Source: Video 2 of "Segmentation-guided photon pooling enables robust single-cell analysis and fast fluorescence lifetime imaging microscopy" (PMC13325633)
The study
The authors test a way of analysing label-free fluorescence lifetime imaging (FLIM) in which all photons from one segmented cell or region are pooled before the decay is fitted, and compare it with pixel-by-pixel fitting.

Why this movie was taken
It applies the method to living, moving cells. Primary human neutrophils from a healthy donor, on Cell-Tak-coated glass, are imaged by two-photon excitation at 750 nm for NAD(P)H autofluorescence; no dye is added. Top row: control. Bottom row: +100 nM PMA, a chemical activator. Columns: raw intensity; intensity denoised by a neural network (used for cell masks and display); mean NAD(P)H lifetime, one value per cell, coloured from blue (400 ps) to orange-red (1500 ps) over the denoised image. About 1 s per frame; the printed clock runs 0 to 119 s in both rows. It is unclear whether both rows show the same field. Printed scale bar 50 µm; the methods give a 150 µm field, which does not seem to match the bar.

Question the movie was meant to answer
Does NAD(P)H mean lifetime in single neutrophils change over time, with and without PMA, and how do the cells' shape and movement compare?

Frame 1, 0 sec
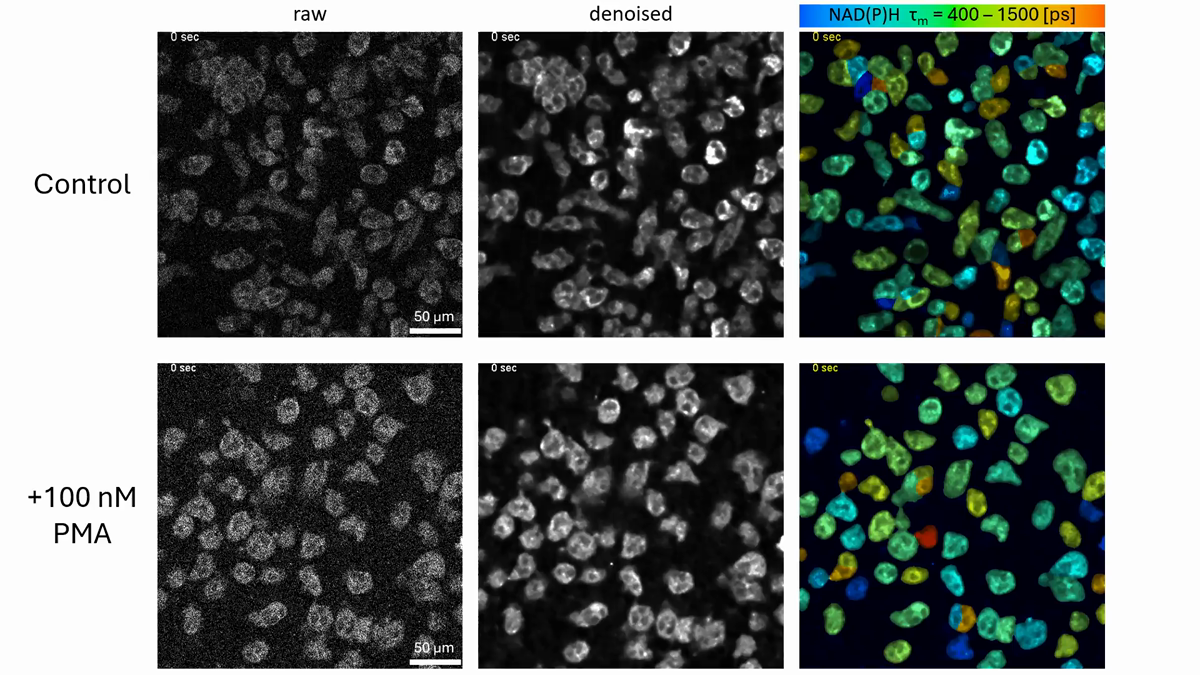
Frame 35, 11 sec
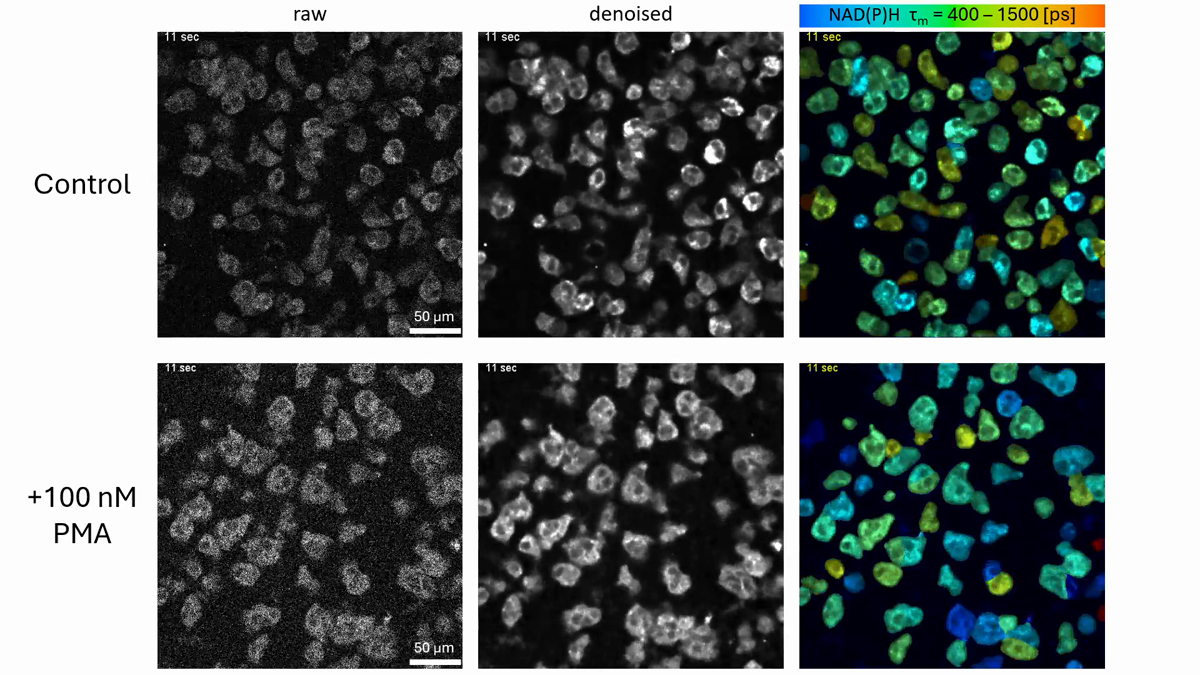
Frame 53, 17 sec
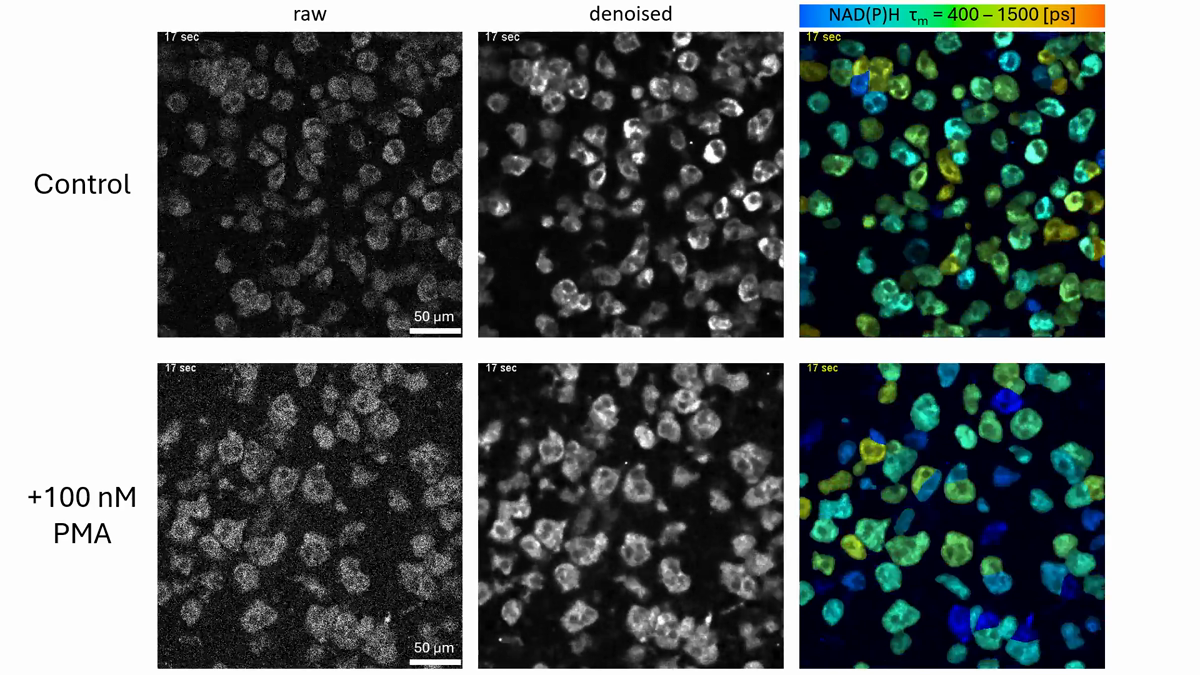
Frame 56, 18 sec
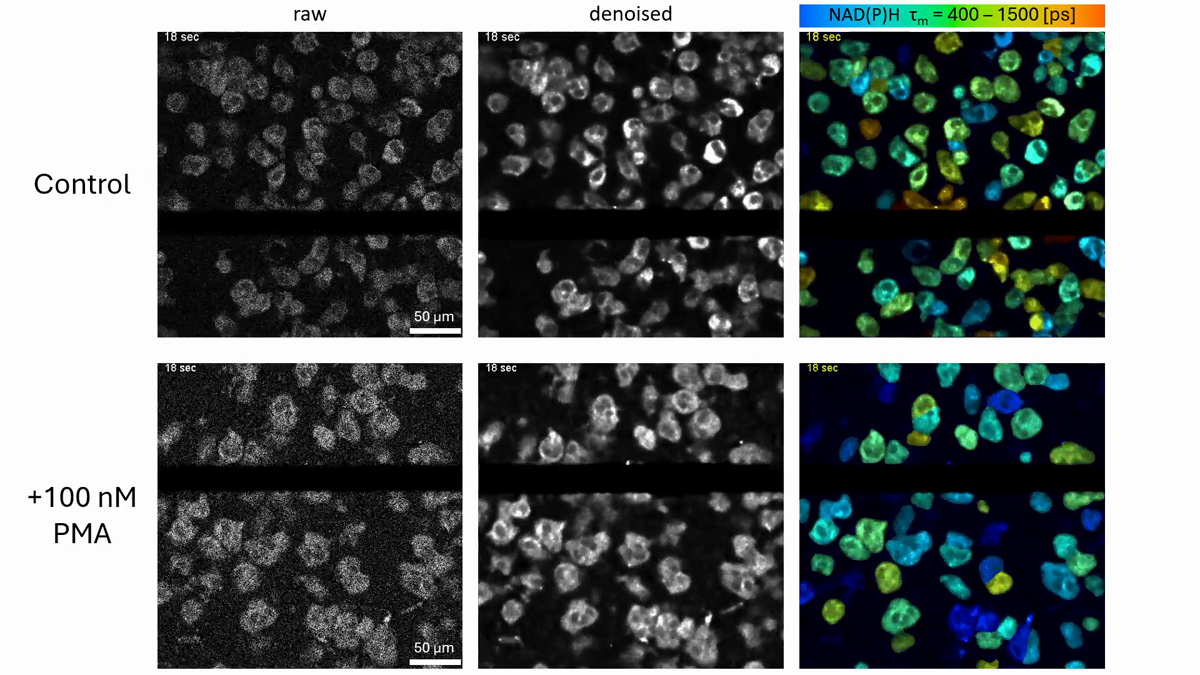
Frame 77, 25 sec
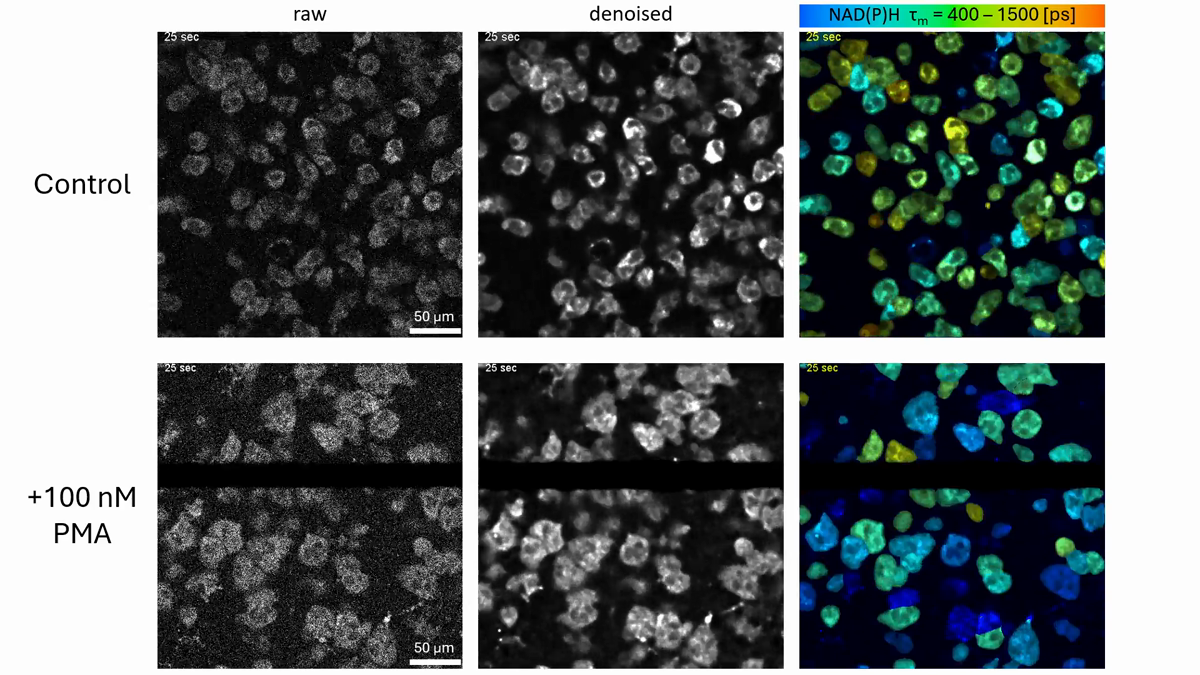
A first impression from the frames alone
NAD(P)H mean lifetime halves across the PMA population within about 40 s, from a control-like start. Seen: PMA cells start with the same intermediate lifetimes as controls, then nearly all become short-lived by 41-43 s. Controls stay near 900 ps. Bright and dim PMA cells both fall, and it is gradual, not a step. Known: PMA activates protein kinase C and then NADPH oxidase, and a lower mean lifetime usually means a larger free fraction. Inference: the whole metabolic onset may have been caught cell by cell, which single-time-point PMA studies miss. Vehicle addition, focus or a changing background could contribute.

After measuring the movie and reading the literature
Activated neutrophils' natural glow shortens within 40 seconds
In one dish from one donor, the natural NAD(P)H fluorescence of 14 of 18 human neutrophils followed after the activator PMA came to decay faster (1 of 19 without it), the typical value falling by about a third and not a half, as the source paper itself plots and reports.

What cannot be tested comes first. There is one dish per condition, one donor, no vehicle or inhibitor arm, and no decay of the background. So the movie can show a change in lifetime, not its cause.

Neutrophils answer PMA by changing glucose metabolism and then making superoxide; a larger free share of NAD(P)H shortens its mean lifetime. The first reader saw lifetime halve across the PMA population in 40 s from a control-like start.

The fall is seen; the halving is not. The bar printed in the movie starts at light blue although cells go to dark blue, so the PMA median pins at 400 ps against it. Fig. 5 carries the full scale. With that scale control stays at 898-903 ps and PMA goes from 919 to 630 ps, about 31%, in a ramp that flattens at 35-40 s, matching Fig. 5b. Of the cells I could follow for 30 s, 14 of 18 with PMA fell by more than 100 ps and 1 of 19 controls did; 4 of 18 did not, and only 18 of 49 were trackable. The control is a 60 s clip shown twice.

Background is the serious rival. Relative to cell signal it rises from 0.255 to 0.34, and tracks with a greater rise lose more lifetime (rho -0.57; control -0.71). Among the only 3 PMA tracks with little rise, just 1 fell. A few per cent of very short-lived photons would suffice. On the other side, comparing segments at the same ratio keeps the fall: 928 to 654 ps and 873 to 651 ps, with controls not falling. Bright segments fall less, 928 to 753 ps. I infer a real cellular change, somewhat enlarged by background, at 0.65. Focus and laser exposure are unlikely: the 60 s cut halves segment area without a lifetime step, and the scanned control is flat.

Mechanism is untested here. In the nearest related paper that I opened, the same PMA dose lowers lifetime and raises the free fraction in eight donors, and lifetime stays low with the oxidase inhibited, so oxidase activity is not required. An older mouse study instead found longer bound lifetimes and no significant free/bound change.

The result is the source paper's own: stated in Section 3.3, plotted each second in Fig. 5b, tracked in Fig. S1; Fig. 4 shows only segmentation. What remains is cautionary: a misleading colour bar, a looped control, rows without matching cells despite a 'same FOV' caption, and background not ruled out.

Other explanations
1. Short-lived background or scatter pooled into the cell decays: 0.25 as main cause, probably some contribution. For: background/cell ratio rises 0.255 to 0.34 in PMA, 0.20-0.21 in control; the track-level correlations above; many Fig. 5b points under 300 ps, below the 336 ps free component of the NADH solution; debris coloured dark blue; by calculation 2.6% of photons at 50 ps or 5.5% at 100 ps would take 910 to 630 ps, assuming amplitude-weighted mixing. Against: the fall persists in bright, large and ratio-matched segments; background was already twice the control's display value at the normal-lifetime start. Matching cannot exclude a background that itself became shorter-lived.
2. Vehicle, mixing or temperature from the addition: 0.07. No vehicle arm, so not excluded by this movie.
3. Focus drift or spreading: 0.02. For: segment area rises 379 to 550. Against: area halves at 60 s with no lifetime step.
4. Laser exposure: 0.01. Control scanned for 60 s is flat.
5. Display: certain as the reason for the apparent halving (truncated bar), not for the fall.

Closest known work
PMC13325633 (source, opened): the same observation, plotted second by second. Nothing is left as new about the fall itself.
PMC12367685 (opened, passages read; shares R. Datta and M.C. Skala): nearest other work. Same cells and 100 nM PMA; lifetime lower and free fraction higher at 15 min in 8 donors, lifetime lower immediately after treatment, partial later rise, low also with PMA+DPI. Differs: sampled in minutes.
PMC2809359 (opened, passages read): murine neutrophils, 30 nM PMA; bound lifetime lengthens to about 3670 ps at oxidase sites, free/bound ratio not significantly changed. Partly conflicts.
PMC5979388 (opened, passages read): PMA shifts monocytes towards 3600 ps; neutrophils with beads.
PMC8964420, PMC11760813 (search abstracts only): fast pentose phosphate rewiring and burst timing.
PMC10881169 (abstract only): fast NAD(P)H switch in T cells.

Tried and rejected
Decoding with the printed bar: saturates and disagrees with Fig. 5b. Control row as 120 s control: it is a loop. Focus as cause: no lifetime step at the 60 s cut. My earlier statement that dim cells read shorter only in the activated dish: withdrawn, because control at 60-65 s (a replay of 0-5 s) gives 866 dim against 879 bright, and PMA already shows 852 against 916 at the start. Background numbers at about 18-25 s: ignored, because of missing scan lines. Registration across the 59-60 s cut gave no shift and a bright fleck stays put, so PMA is probably the same field after a pause or refocus of unknown length. One script failed on syntax. Ratio bins with 4 or fewer segments were not used.

